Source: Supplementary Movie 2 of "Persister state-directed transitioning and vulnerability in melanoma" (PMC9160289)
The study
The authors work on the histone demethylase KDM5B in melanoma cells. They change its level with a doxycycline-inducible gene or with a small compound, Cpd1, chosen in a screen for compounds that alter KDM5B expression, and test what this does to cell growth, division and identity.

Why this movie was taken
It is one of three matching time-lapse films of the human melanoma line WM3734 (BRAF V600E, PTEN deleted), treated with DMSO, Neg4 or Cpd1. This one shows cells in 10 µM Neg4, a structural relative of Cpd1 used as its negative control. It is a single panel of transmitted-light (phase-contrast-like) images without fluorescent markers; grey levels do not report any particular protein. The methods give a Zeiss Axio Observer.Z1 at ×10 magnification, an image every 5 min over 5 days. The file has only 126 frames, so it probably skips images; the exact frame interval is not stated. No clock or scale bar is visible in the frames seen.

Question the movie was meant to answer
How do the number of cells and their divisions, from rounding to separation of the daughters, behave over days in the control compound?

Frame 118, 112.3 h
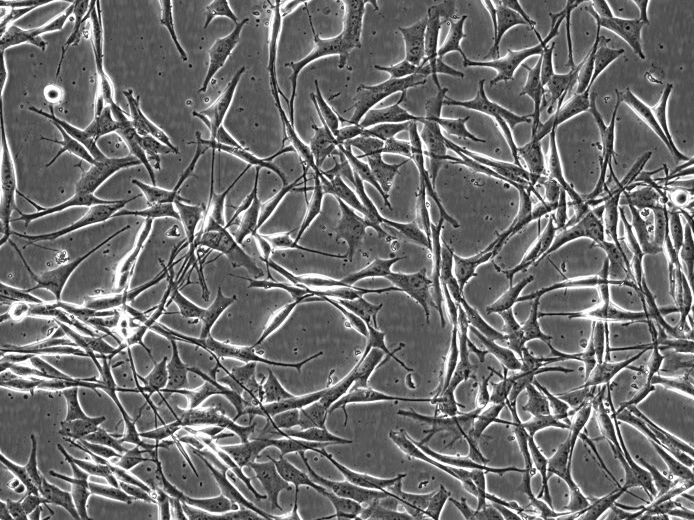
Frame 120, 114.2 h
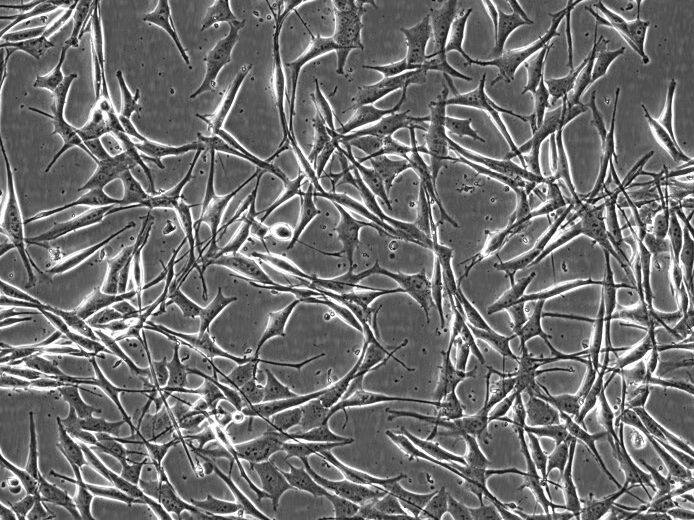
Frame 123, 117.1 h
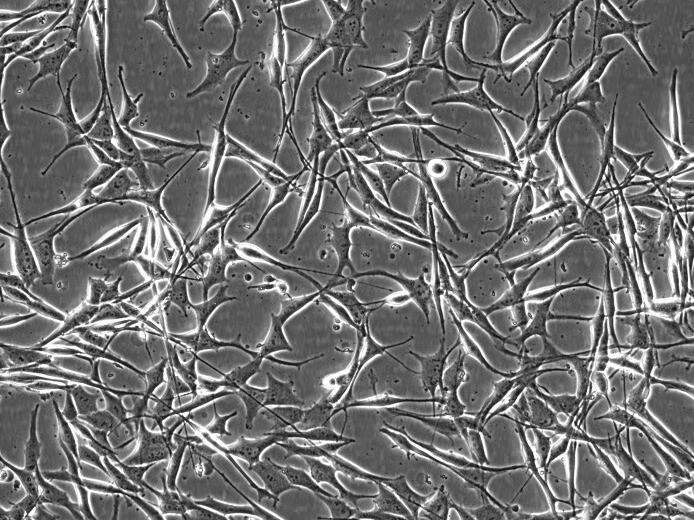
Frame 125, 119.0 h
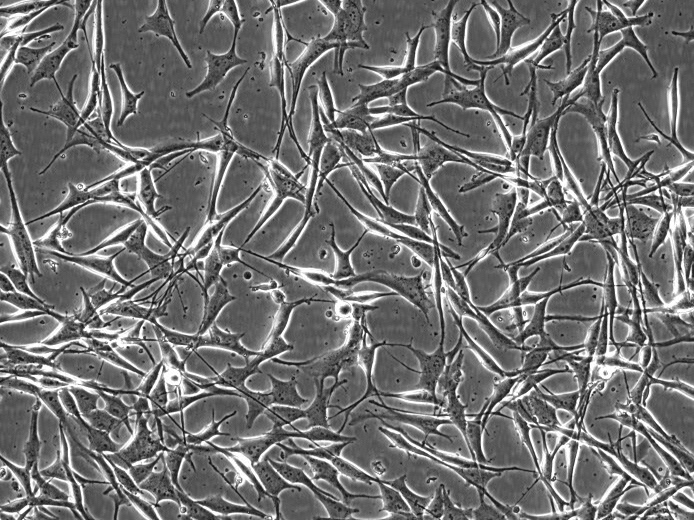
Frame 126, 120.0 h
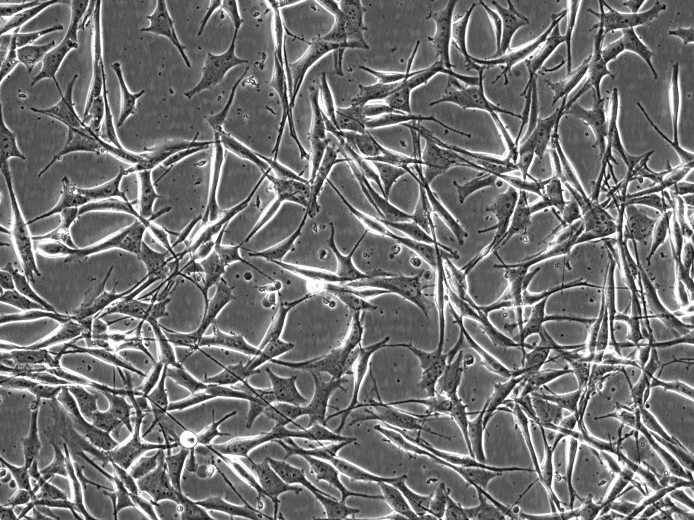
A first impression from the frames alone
Rounded mitotic cells seem to be pulled along a remaining tether before or during cleavage. Seen: the ball in the central gap at 114.2 h leaves its place and bright rounded bodies appear on the adjoining bundle. Between 119.0 and 120.0 h the ball below the bundle is replaced by a bright body on the bundle, and a lower-left ball is replaced by one near its fibre's anchor. Established: mitotic cells can retain retraction fibres while cortical tension rises. Inference: a one-sided tether could carry a dividing cell to its anchor, so daughters in a crowded culture would return to the network and leave open gaps unfilled. One frame per hour leaves replacement by a neighbour possible.

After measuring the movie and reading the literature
Rounded dividing melanoma cells sometimes jump sideways
Some melanoma cells that have rounded up to divide shift by one to a few cell-widths within about an hour, somewhat more often than chance along the line the cell lay on before, but not reliably toward the fibre still seen attached to them.

Adherent cells let go of most of the dish to divide, round up, and stay held by thin retraction fibres (established; summarised in PMC7614879). The first reader suspected that balls late in this film are pulled along one remaining fibre to its anchor. The decisive test, following each ball through the original 5-min images, cannot be run on this hourly file, so paths are not seen.

Of four named events, one is convincing: at frames 122-123 a ball with a fibre along the gap's edge is gone an hour later and a bright body lies about 60 px along that fibre. The central event at 125-126 is probable. The striking lower-left event is unresolved, because the fibre predates rounding and an adjacent flat cell changes in the same frame. The 120-121 event is unresolved.

Sparse fields settle that jumps exist. Isolated cells in Neg4 (f46, f53) and two neighbours in DMSO (f37) reappear 36-56 px away, round or as a pair. Successors over 25 px away were matched for 9 of 23 Neg4, 9 of 34 DMSO and 33 of 125 Cpd1 balls, but most Neg4 and DMSO balls could not be matched, so these are not rates. Many divisions stay put.

The proposed direction fails. Of seven jumps with one visible tail, three go toward it and four away; the automatic test shows no excess in Neg4 or DMSO, only in Cpd1. Moves do not clearly favour denser ground, so daughters abandoning gaps is unsupported.

A weaker pattern remains. In an unselected test 41 of 84 moves lie within 30 deg of the axis before rounding, where 28 are expected, and 19 of 38 of the longer ones do. It holds in Neg4 (10 of 14) and Cpd1 (26 of 54) but not in DMSO (5 of 16), and there is no preference for the farther old end (9 of 15). Shorter moves may be plain separation of daughters.

Uneven hold by fibres on either side of the old axis is my leading inference, at about even odds; drifting of loose balls probably contributes. Force, adhesion and breakage are untested. The paper's Fig. 3 and Supplementary Figure 7 plot counts, division times and cell-cycle traces, not positions. Ras-ERK signalling is known to sever these fibres and increase displacement, and radial glia jump to divide. This is at most a modest new case of known mechanics.

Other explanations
1. Replacement by a neighbour. For: hourly frames, crowding; it stays open for events c and d and for Cpd1 f42. Against: Neg4 f46 and f53 have no neighbour to swap with, and wrong-time matches are rare in early frames. About 35% for event c; under 10% for all jumps.

2. Drift or rolling of loose balls. For: off-axis moves without a visible fibre (Neg4 f50; DMSO f43, f50), and no axis alignment in DMSO. Against: mean displacement is near zero in all three movies, and two DMSO neighbours at f37 leave in different directions, each along its own axis. About 25% as main cause.

3. Ordinary anaphase separation along the old axis: the matched bright body is one daughter, which would give axis alignment without any jump. It fits the 8-20 px moves and was not excluded there. Against: moves over 20 px keep the alignment (19 of 38), and 36-56 px shifts of a whole ball or pair are too long. About 10% as main cause of the large moves.

4. Pull toward the single visible tether (first reader). For: event a, DMSO f89, Cpd1 f42, and the Cpd1 automatic cosine 0.33 against control 0.03. Against: 4 of 7 go away; Neg4 0.07 against control 0.18; DMSO 0.23 against control 0.40. About 10% as a rule.

5. Early respreading and crawling by daughters. Against: bodies are still round on arrival at Neg4 f47 and DMSO f38. It may add to others.

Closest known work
Nearest: PMC7614879 (opened). Oncogenic Ras-ERK signalling severs retraction fibres, increases displacement and orientation change of cells leaving mitosis (their Figs S1C-E), and lets daughters escape the mother's footprint. Same: ERK-driven setting, displacement, fibres. Differs: engineered Ras cells; the passages read show no long jump of a round body. Left as new: only the size and occasional axial direction of jumps in a BRAF-mutant melanoma line.

PMC7467727 (opened): outer radial glia 'jump and divide' along one long fibre, also in dissociated culture. Same: body jumps along a process around division. Differs: neural cells, jump precedes mitosis.

PMC7619237 (opened): elongated endothelial cells keep their shape through division. Same: interphase shape sets the division. Differs: no rounding, no jump.

PMC7521479, PMC4910015 (abstract openings only): interphase axis or edge retraction sets spindle orientation. Differs: spindle, not cell position.

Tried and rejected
Brightness detector: too many false hits in dense frames. Template detector: missed most of the four late named balls at its 0.65 cut, so late events were judged by eye. Pooled automatic tether test looked positive (cos 0.27, p<0.001, n=91), but the wrong-time control was also biased, and no excess remained in Neg4 or DMSO; tether axis (cos2) was not significant (p 0.055-0.59). Stronger tethers did not go with longer moves consistently. Segmentation axis test: only 10 usable moves (cos2 0.34, p 0.03), toward far end 5 of 10, and DMSO -0.09 in 5; replaced by a check. Earlier idea that the ball goes to the place of the old far end: dropped (9 of 15, 5 of 10). Move toward denser ground: no clear effect. One script failed on syntax.

